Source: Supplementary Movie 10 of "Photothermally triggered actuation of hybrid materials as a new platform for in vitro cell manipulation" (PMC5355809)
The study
The authors build a cell culture surface of stiff polymer microplates standing in a temperature-responsive hydrogel loaded with gold nanorods. It is designed to deform locally where near-infrared (808 nm) laser light is focused, as a way to apply mechanical stress to cultured cells.

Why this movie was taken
It is a cell manipulation test under the strongest conditions described ("very vigorous strain"). Mouse mesenchymal stem cells (D1 ORL UVA line) were grown for 24 h on the surface (30% v/v nanorod stock). Grey signal is CellTracker Green CMFDA, a dye labelling living cells, in epifluorescence. The caption also mentions reflected brightfield imaging of the microplates at the same location; the first and last frames look like epifluorescence only. The laser was aimed under the upper part of the right-hand cell: two 3 s pulses at about 18 mW, one at about 11 mW, two at about 4 mW. Cells were imaged at 5 frames per s; playback is 4x. No clock is printed; pulse times are not given. Scale bar 10 µm.

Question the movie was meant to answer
What happens to the shape of the cells during and after each laser pulse, and where?

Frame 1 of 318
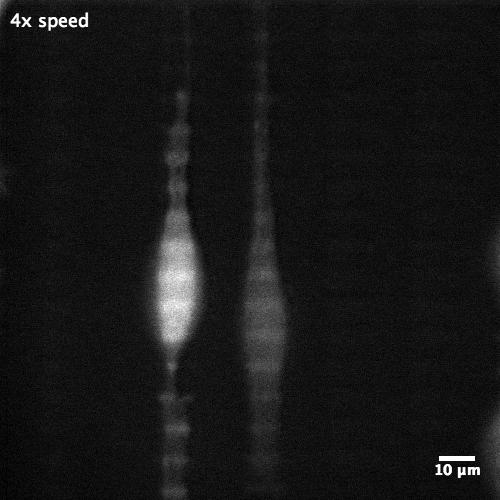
These are two mouse mesenchymal stem cells, adherent contractile cells that normally keep their shape by balancing actomyosin tension against their adhesions to the surface. Here the anchors can be moved: nanorods turn near-infrared light into heat, the hydrogel deforms locally, and the embedded stiff plates should shift with it. The experiment asks whether a cell pulled or squeezed under its upper part stretches, lets go or recoils, whether its neighbour is affected, and whether shape recovers between pulses.

Both cells are spread and strongly polarised, with a spindle-shaped body about 11–12 µm wide tapering into processes tens of micrometres long. The parallel alignment suggests that the rows of plates guide their spreading. Crossbands repeat every 8–9 µm along bodies and processes, probably where cytoplasm thickens or settles against successive plates, although light reflected by the plates could contribute. The left cell's lower process narrows to a thread before widening again, so that far segment could belong to another cell.

CMFDA is trapped after esterase cleavage and thiol binding, so the retained dye indicates largely intact membranes. The left body's brighter signal may reflect greater thickness or dye loading. Neither cell shows obvious blebbing or rounding, so this looks like the resting state, though one frame cannot establish that no pulse has begun.

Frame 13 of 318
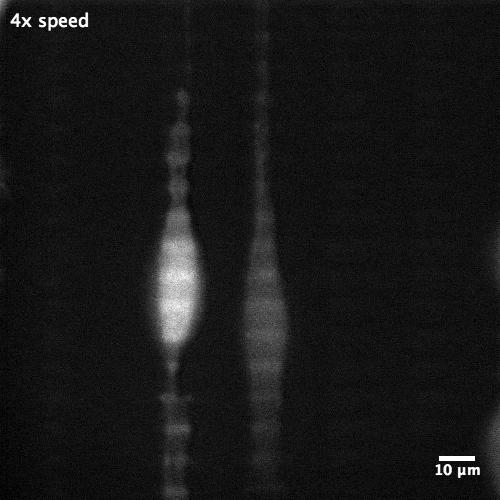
Both cells hold their resting shape over this interval, about 2.4 s if every acquired frame is kept. Their tension and adhesion appear balanced, with no sign that the plates beneath have begun to move. The right cell, whose upper part is the laser target, keeps its taper, body width and crossband spacing there, so nothing suggests local stretching or squeezing. The left cell's body and thin lower neck are also unchanged. The slight sideways offset is well under 1 µm and shared by both cells, as expected from drift rather than a local pull.

Dye brightness is steady too, giving no hint of leakage. This supports the earlier reading of a pre-pulse baseline. It also suggests that the cells' own remodelling is too slow to see over a few seconds, so a later abrupt, local shape change would more likely come from the actuated surface than from spontaneous movement.

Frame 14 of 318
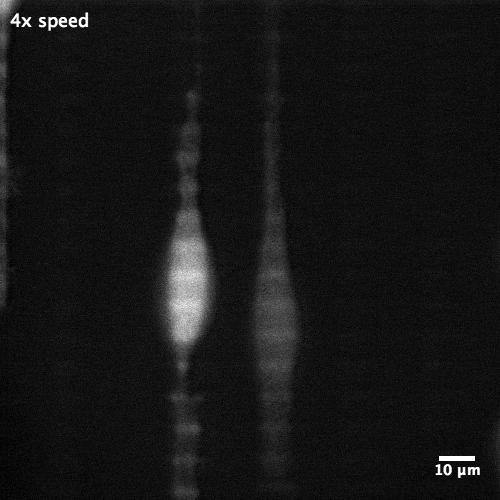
Neither cell deforms over this single step (about 0.2 s). Both, along with their processes, are carried sideways together by just under 3 µm. The neighbours at the edges shift the same way: a long cell or process comes into view on the left while the cells on the right slip out.

The right cell keeps its taper, body width and band spacing in the laser-targeted upper part, and the gap between the two cells is unchanged. A pulse heating the hydrogel locally should displace the targeted part more than distant parts, bending or stretching the cell. A uniform shift therefore points to the stage or sample moving, probably during repositioning, and not to actuation or cell migration, which is far too slow.

This refines the earlier expectation: abruptness alone does not identify a pulse. The evidence to look for is displacement that differs along a cell or between neighbours. The cells still appear to be at rest, with their adhesions holding.

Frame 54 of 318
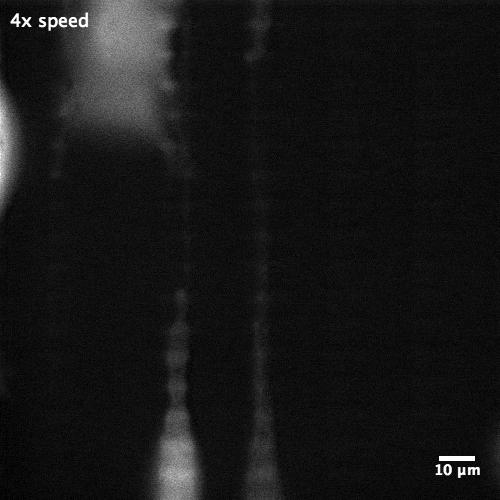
Neither cell shows any sign of being stretched or squeezed yet. Both spindle cells are carried about 55 µm along their long axes and only about 3 µm sideways, with taper, band spacing and separation kept, then settle. So the sample was again being repositioned. The left body's dimming as it nears the field edge probably reflects uneven illumination more than dye loss.

A broader cell now in view spans the space between rows. Its side is scalloped every 8–9 µm, matching the crossbands, and its lower margin arches inward between two corner extensions. In other adherent cells, such arcs form where contractile tension pulls free membrane inward between anchors, so this cell is probably gripping successive plates, with its blurred body lying out of focus. That would make it sensitive to local plate movement. A faint thread links its corner to the left spindle's tip, but contact is uncertain.

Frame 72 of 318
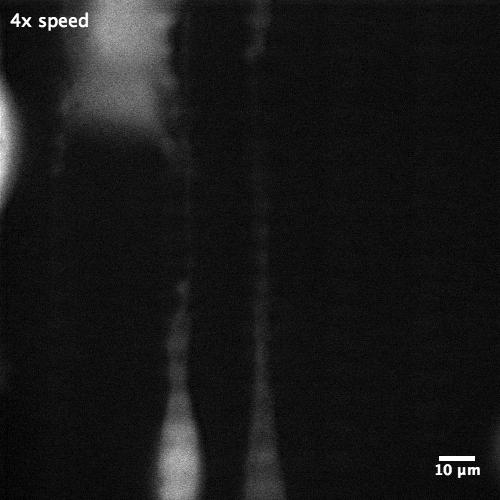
The hydrogel under the right spindle's upper process is probably collapsing in the first laser pulse, and both spindles are pulled toward it. Within one frame step (about 0.2 s if every acquired frame is kept) the right spindle's upper process is veiled by a broad haze and the left one loses its crossbands. The haze lasts only about 1.6 s, shorter than a 3 s pulse, so the true on-time or frame interval may differ. It also covers cell-free gel beside the right spindle, where faint plates slant toward the heated zone, so part of it is probably light scattered by collapsed gel and not the cell itself spreading. In other work, NIPAAm gels become scattering when heated past their transition (PMC7357574).

The left spindle's upper process shortens: after the haze clears, its thick lower part has been drawn 2–3 µm up its axis, while its tip has moved less than 1 µm relative to the broad cell. Its crossbands return only partly, so recovery is incomplete. The broad cell keeps its margin, so the strain is local. Neither spindle visibly detaches, rounds up or loses dye abruptly; cytoplasm and adhesions seem to follow the surface passively.

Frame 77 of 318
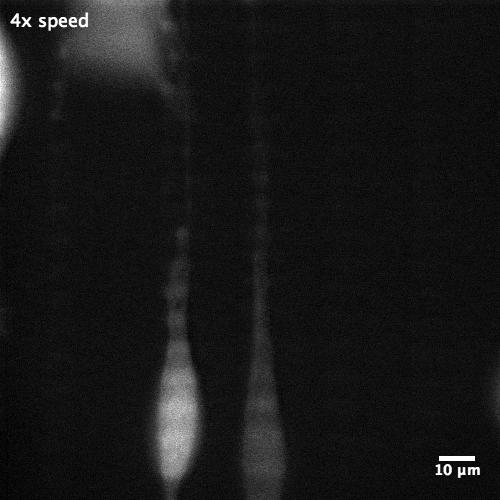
Neither the spindles nor the broad cell is visibly being strained anew here. Over about 1 s (if every acquired frame is kept), all are carried about 15 µm along the spindles' long axes with almost no sideways shift. The left spindle's tip, the right spindle's bands and the broad cell's corner extensions travel nearly equally, in two bursts separated by a near-pause. A laser-heated patch of hydrogel should move the nearest part of a cell most, so this is probably another stage repositioning.

The left spindle's upper process shows its crossbands clearly again, so the process has probably settled back onto its plates and kept its adhesions. Those bands remain crowded: from the tip to the process base they span about 2 µm less than before the pulse. Sample movement cannot change distances within one cell, so gel and cell have not yet fully relaxed. The body still tapers into the thin lower neck, now back in view, with no rounding or blebbing and no obvious loss of retained dye.

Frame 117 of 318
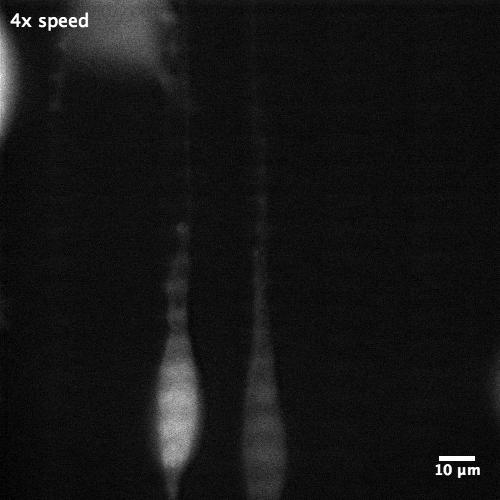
The hydrogel goes through another collapse-and-relax cycle, probably the second pulse, and the cells are drawn toward the heated zone with it. After a small shared drift along their axes, haze veils the right spindle's upper taper and the gel beside it within one frame, and the left body loses its crossbands. Plates in the next row slant and slide about 5–6 µm toward the zone. The haze lasts about 2 s. The right spindle's upper process bends sideways by roughly 1 µm just beyond it, as expected if converging anchors push a slender process into slack, though scattering blurs its outline. When the right spindle's bands return about 0.6–1 s later they are still displaced by some 5–6 µm, and they slide back over the next 3–4 s.

The left spindle, though not the target, shortens from tip to lower body end, from about 68 to 62 µm, mainly because the lower end rises. It recovers only to about 66 µm by the end. Sample drift cannot change a distance within one cell, so the plates probably converge as the gel shrinks, and slow gel relaxation then limits recovery; scattering and defocus make the mid-pulse value approximate. Neither spindle rounds up or abruptly loses dye.

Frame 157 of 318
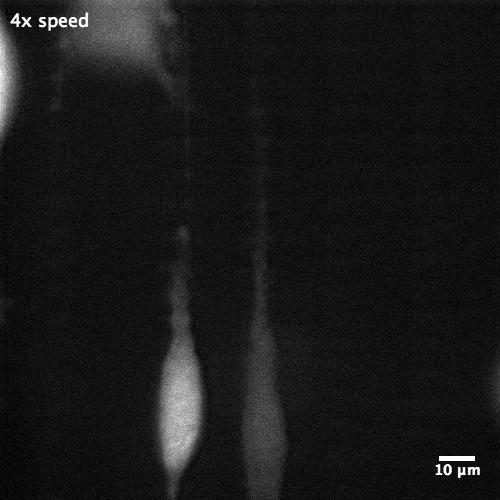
The hydrogel goes through another collapse-and-relax cycle and has entered a weaker one, and the cells follow both without visible lasting damage. In the first, haze veils the right spindle from its upper taper into its body for about 1.6 s, and its upper process kinks sideways by about 1 µm just beyond the heated zone. Probably the converging plates push this slender process together until it bends; it straightens again within about a second of the haze clearing. The left spindle shortens about as much as in the previous pulse, from roughly 66 to 61 µm, and is back near 65 µm. The right spindle's taper and both cells' bands are back within about 3 s, although the bands are still sliding home. This recovery suggests a largely elastic response with most adhesions kept.

In the second, bands vanish again, but the haze is fainter and the right spindle stays better defined, widening mainly where its process joins the body, and the left shortens by only about 1.5 µm. This grading fits the roughly 11 and 4 mW pulses, though the power assignment is inferred. The more distant broad cell hardly changes, so the strain is local. The left spindle loses its bands while its outline stays sharp, so defocus alone cannot explain the loss. More likely the plates tilt or bunch, changing the relief or reflection that makes the bands.

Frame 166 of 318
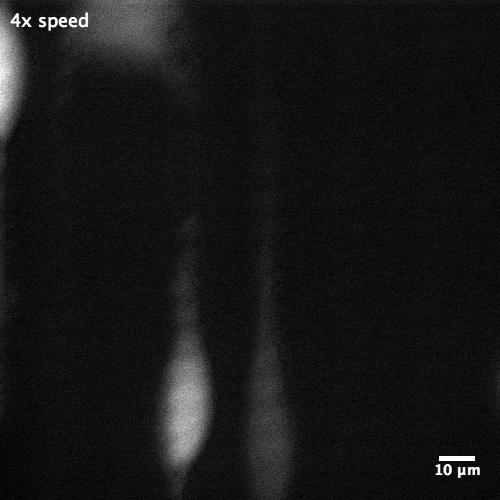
The hydrogel relaxes from the weaker, probably fourth, pulse, and both spindles return with it to the shapes they had before it. The right spindle recovers its outline first: the bulge where its upper process joins the body narrows back to a smooth taper within about 0.4–0.6 s, if every acquired frame is kept. Crossbands then reappear in both cells and are clear by about 1.2 s, in the right taper as well as the body. Such quick recovery probably reflects elastic plates and gel carrying attached cells back, since active cell re-spreading would usually be much slower. The left spindle's length hardly changes and stays near 65 µm, about 3 µm short of its starting length, so shortening left by the stronger pulses has not relaxed yet. Neither spindle rounds up or obviously loses dye, so most adhesions probably held.

The final abrupt change is probably not a fifth pulse. In one step, about 0.2 s, both spindles, the distant broad cell and the neighbours at the field edges shift sideways together by roughly 2 µm and blur. Local heating spared the broad cell before, so sample movement with motion blur or defocus is likelier, though a pulse starting underneath cannot be excluded.

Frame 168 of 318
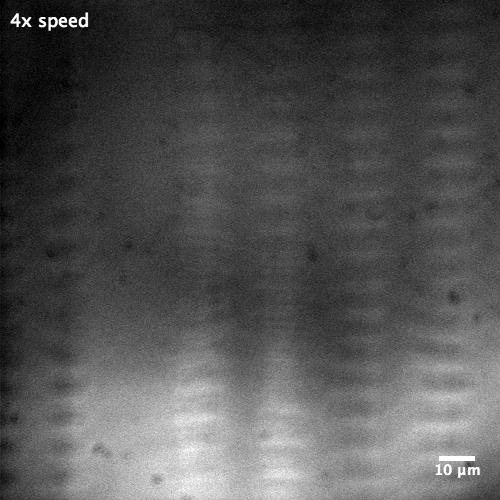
The spindles are not responding to a pulse here: within one frame step they and the neighbouring cells are carried roughly 8 µm sideways and a similar distance along their axes, keeping their separation and tapered shapes. A locally heated gel could not move them all equally, which settles the earlier doubt in favour of sample movement.

The view then switches to what looks like reflected brightfield, revealing the plates the cells grip. The plates repeat about every 8.5 µm within rows, matching the cells' crossbands and the broad cell's scallops. The clearer rows lie about 23 µm apart, close to the spacing between the spindles. So each spindle probably spreads along one row, bridging many plates, which explains why plate movement could shorten it.

Plates in two central rows are indistinct along part of their length, but uneven light or focus could explain this as well as tilting. CMFDA signal is not distinguishable in this view, so its absence says nothing about cell damage.

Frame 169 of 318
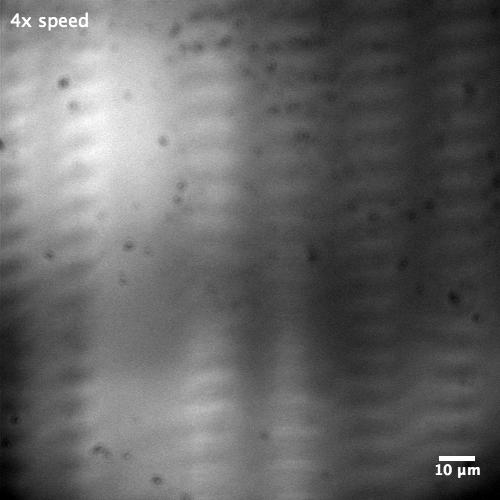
The plates and gel are probably being carried along again, and this step gives no secure sign of a new pulse. Within one frame, about 0.2 s if none were dropped, both central and right-hand rows shift roughly 2–3 µm sideways and a similar distance along their length, while keeping their 22–23 µm row spacing. Laser heating should displace the nearest plates most, so a shared shift points to sample movement.

The reflection does change unevenly. The left rows become much brighter, and some of their bands slant while those in the right rows stay nearly level. The gel surface could be undulating or tilting there, turning plates so they reflect more light, but a focus or illumination change would do the same. The indistinct stretch in the two central rows persists despite the shift, which leaves open lasting plate disorder or overlying cell material. Cell outlines cannot be followed in this view, so neither their shape nor attachment can be judged.

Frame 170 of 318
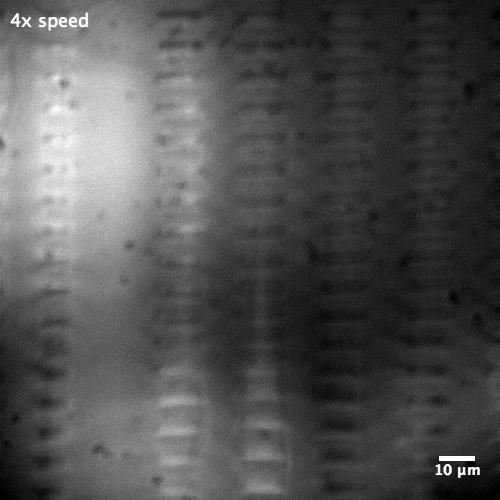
The plates stand upright and in register again, so the gel beneath them is probably at rest and not under a pulse. Within one step (about 0.2 s) all five visible rows move sideways together by about 7–8 µm and come into focus, which points to repositioning and refocusing, since heating should displace the nearest plates most. Plates repeat every 8.5 µm and are about 12 µm wide, close to the spindles' body width. This supports the idea that each cell spreads along one row and that plate edges set its width.

The formerly indistinct stretch of the two central rows now shows faint, fairly regular plates, arguing against lasting gross disorder. A thin line runs along one of these rows over the plates, possibly a cell process, though its identity is uncertain. Lower plates in these two rows look bright while neighbours look dark, which could reflect tilt, uneven light or overlying cell material.

Correction: the slanted bands that I suggested might be gel undulation were probably mostly defocus, as they are now nearly level.

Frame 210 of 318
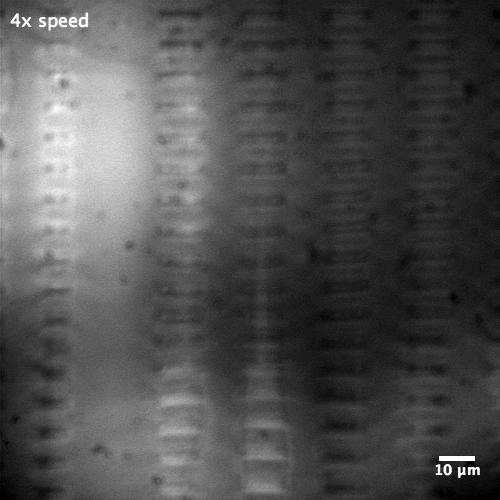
The hydrogel goes through a full local pulse, probably the fifth, now visible through the plates themselves. Even beforehand, plates beside the zone creep outward by a few tenths of a micrometre, as if still relaxing from earlier pulses. Then a glow about 30 µm wide and 45 µm long switches on around the right central row within one frame, strengthens and switches off within one frame after about 1.8 s. Heated NIPAAm gels scatter light (PMC7357574), and the study's nanorod-free control shows no glow at about 68 mW, so light scattered by collapsed gel is likelier than laser light reaching the camera directly. A comparable glow appears without cells at about 4 mW, so its strength fits this pulse's stated power.

Plates converge more gradually. Those flanking the zone slant toward it, and below the zone they move roughly 2–2.5 µm in the left central row and 2–6 µm in the right one; plates above move 1–2 µm the other way. The most distant row stays within about 0.3 µm, so the strain is local. When the glow stops, the plates relax fast at first, but those in the right row still lag by 1–2 µm at the end, over 2 s later. The thin line reappears intact. It broadens into the brighter lower plates, so it is probably the right spindle's upper process, lying over the heated zone as intended.

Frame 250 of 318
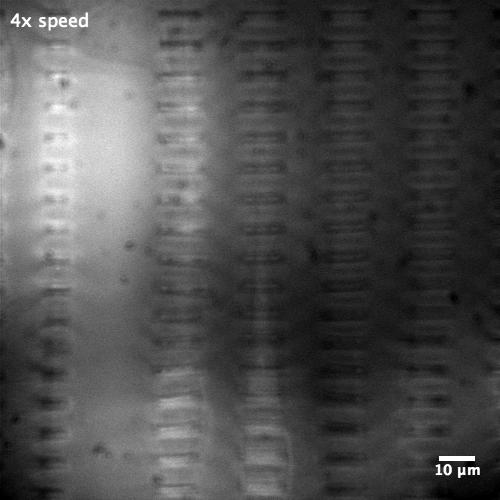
The hydrogel finishes its slow relaxation over this interval of about 8 s (if every acquired frame is kept). There is no glow around the heated zone, and plates do not fan toward it. Plates below the zone in the right central row creep outward by a further 1–1.5 µm or so, quickly at first and then ever more slowly, while those in the left central row move just under 1 µm and the distant row hardly moves. So the gel recoils in two stages, a fast one followed by a tail lasting several seconds, probably as water re-enters the collapsed network, and the cells' anchors are carried back on that schedule. Plates soften briefly partway through and then sharpen, but distant rows soften too and no displacement follows, so a focus fluctuation is likelier than a pulse.

The thin line, probably the right spindle's upper process, stays continuous for about 35 µm across the previously heated zone and still widens into the brighter lower plates. A process that had lost all its anchors would probably have retracted or gone slack, so some adhesions held, although cell edges are hard to follow in this view.

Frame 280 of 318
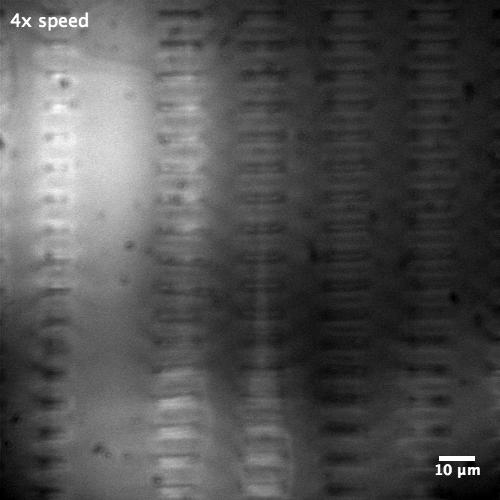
The hydrogel stays at rest over this interval, about 6 s if every acquired frame is kept, and the cell material on it does not visibly change. No glow returns around the right central row, and no plates fan toward the previously heated zone. Plates soften and sharpen again, in rows far from that zone as well as near it, and return to the same positions. This repeat supports focus fluctuation over a weak pulse.

The right central row shows no further shift that can be separated from this blur, so the gel has probably finished most of its elastic recovery, with no sign of delayed collapse. The thin line, probably the right spindle's upper process, remains continuous and still widens into the brighter lower plates. There is thus no sign of delayed retraction or snapping several seconds after the strain, consistent with adhesions that held, although this view cannot show the cell's full outline or its viability.

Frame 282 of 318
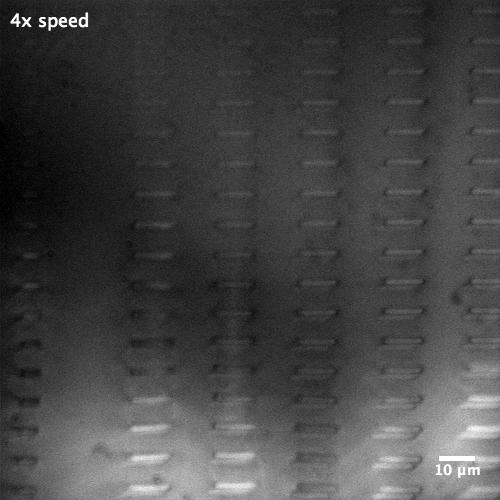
The gel and plates are being moved and refocused here, and neither they nor the cells show a local pulse. In about 0.4 s, if every acquired frame is kept, the visible rows pass through a blurred, slanted phase, then sharpen about 7–8 µm to one side with their spacing kept. Heating would move the targeted row most, and no glow or fanning appears around it.

The sharper focus on the plate edges supports recovery: plates in both central rows lie level and in register across the previously heated zone. The thin line, probably the right spindle's upper process, remains faintly traceable and has shifted with its row, as an attached process should. Toward the lower end of the right-hand rows, plates show doubled edges, perhaps because they lean and expose two edges, though focus could contribute.

Correction: lower plates in right-hand rows are now bright too, so brightness alone is weaker evidence for overlying cell material than I implied.

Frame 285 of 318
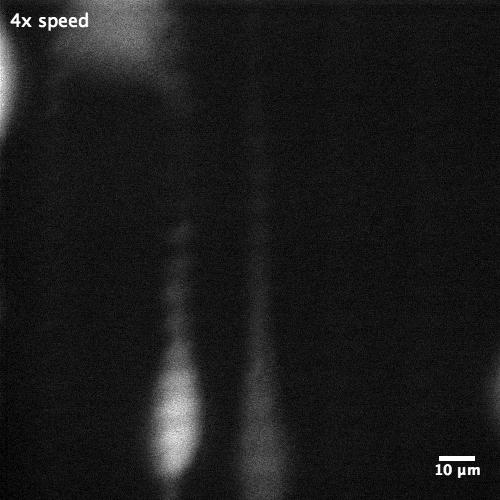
Both spindles have come through the pulses still spread, tapered and dye-filled. The view returns to fluorescence, and their retained CMFDA argues against gross membrane rupture, although blur prevents detection of a small leak. The spindles lie on the two central rows about 22 µm apart, and the right one narrows into a faint continuous process where the thin line ran, strengthening that identification. The process still crosses the heated zone, so it kept anchors at least beyond it. Its taper there looks smooth while the left spindle's process is banded in the same frames, a hint that this stretch no longer follows the plates beneath it.

The left spindle measures about 67 µm from tip to lower body end, longer than the 65 µm left after the fluorescence pulses and close to its original 68 µm. It probably re-lengthened as the gel finished relaxing, carrying its anchors back, though defocus makes this uncertain. The broad cell keeps its inward-arched margin, so it is probably still anchored at its corners.

In the last step both spindles and their neighbours shift together by roughly 8 µm sideways and 8 µm along their axes, and the left spindle's crossbands blur: repositioning and defocus, not a pulse.

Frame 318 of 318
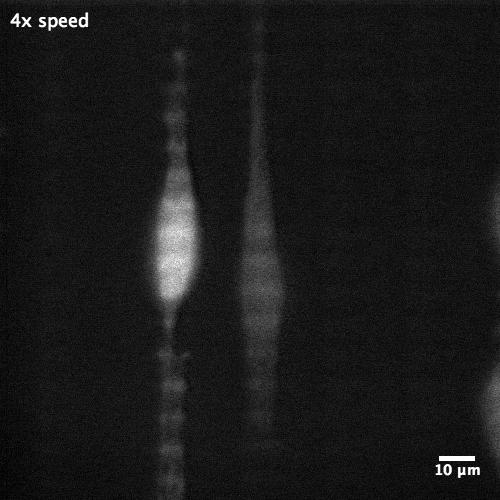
Both spindles are back at rest and have regained most of their starting shape, so the strain they took was largely reversible. The left spindle measures about 67 µm from tip to lower body end, now in good focus and within 1 µm of where it began. Its thin lower neck remains continuous, and its bands are as strong as at the start.

The right spindle keeps its body width of about 11–12 µm, but it has not recovered fully. Along some 25 µm of its upper taper, the stretch over the heated zone, the crossbands seen at the start are almost gone and the outline runs smooth, while its own body and the left spindle stay banded in the same frames. Focus alone should not erase bands in one stretch only. The taper may have peeled off the plates and now bridges them under tension, or its cytoplasm may have redistributed; nothing here separates these. Both cells retain CMFDA, with no rounding or obvious blebbing. Longer-term viability and internal stress responses cannot be judged.

Midway, the cells are carried about 48 µm along their axes with their spacing kept, and then stay still, so this is repositioning and not a pulse. Bands blur briefly while the sample moves, then return everywhere except in that taper.

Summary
Mesenchymal stem cells hold a spindle shape by balancing contractile tension against their adhesions. Here the spindles lie along rows of microplates, so the plates can move their anchors. Nanorods convert near-infrared light into heat, the hydrogel probably collapses locally, and plates and cells are drawn toward the heated zone. Times assume 0.2 s per frame without cuts.

The cells rest at first, apart from stage moves. Five probable pulses follow, matching the five described: at about 11.0, 17.4, 24.4 and 29.6 s in fluorescence and 37.8 s in reflected brightfield. Each is marked by haze or glow that switches on and off nearly within a frame and lasts about 1.6–2 s, less than the stated 3 s, so on-times or frame interval are uncertain. The left spindle shortens from about 68 to 62 µm in the second pulse, by a similar amount in the third, and by only about 1.5 µm in the weaker fourth. In the fifth, plates below the zone move 2–6 µm toward it, then relax quickly at first and more slowly for several seconds. A comparable glow appears in the study's cell-free movie at about 4 mW, so this response fits the last 4 mW pulse. By the end the left spindle is within 1 µm of its starting length, and both cells retain dye.

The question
The movie answers this partly. During each pulse, the part of the right spindle over the heated zone is veiled (frames 56–63, 88–97, 123–130, 149–157). The veil also covers cell-free gel, so it is probably scattered light more than cell spreading. Where the right spindle's upper process can be seen, just beyond the zone, it bends sideways by about 1 µm in the second and third pulses. Its crossbands reappear displaced by 5–6 µm after the second pulse and slide back over 3–4 s. The left spindle shortens, mainly because its lower end rises, while the distant broad cell hardly changes, so the strain is local. Outlines return within about a second, but lengths recover more slowly and remain about 3 µm short after the fourth pulse. Recovery is not complete in the targeted cell: its upper taper, still banded after the fourth pulse (161–165), is smooth by 287 and stays so to 318. Scattering and defocus hide the targeted cell's exact shape during pulses, and pulse powers are inferred from order and strength.

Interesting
About 25 µm of the right spindle's upper taper loses its bands between 165 and 287, a span that includes the fifth pulse, while its own body and the left cell keep theirs. The targeted stretch may have peeled off the plates and now bridges them, or redistributed its cytoplasm. I am confident of the difference and its rough onset, but not of its cause. Confocal z-stacks with a paxillin marker before and after each pulse would test this.

The left spindle was near 65 µm after the fourth pulse but about 67 µm by frames 286–318. Plates beside the zone are seen creeping outward before and for seconds after the fifth pulse, so slow gel relaxation probably explains much of this, with viscoelastic cell re-lengthening possible too. Confidence is moderate. Tracking embedded beads and cell ends together, with or without blebbistatin, would separate them.

The right spindle's upper process bends when its plates converge and straightens within about a second afterwards. A process under strong tension should shorten before it bends, so the plates may move faster than actomyosin can take up slack. The bend is small and partly blurred, so this is a guess. Imaging actin at higher speed during graded pulses would test it.

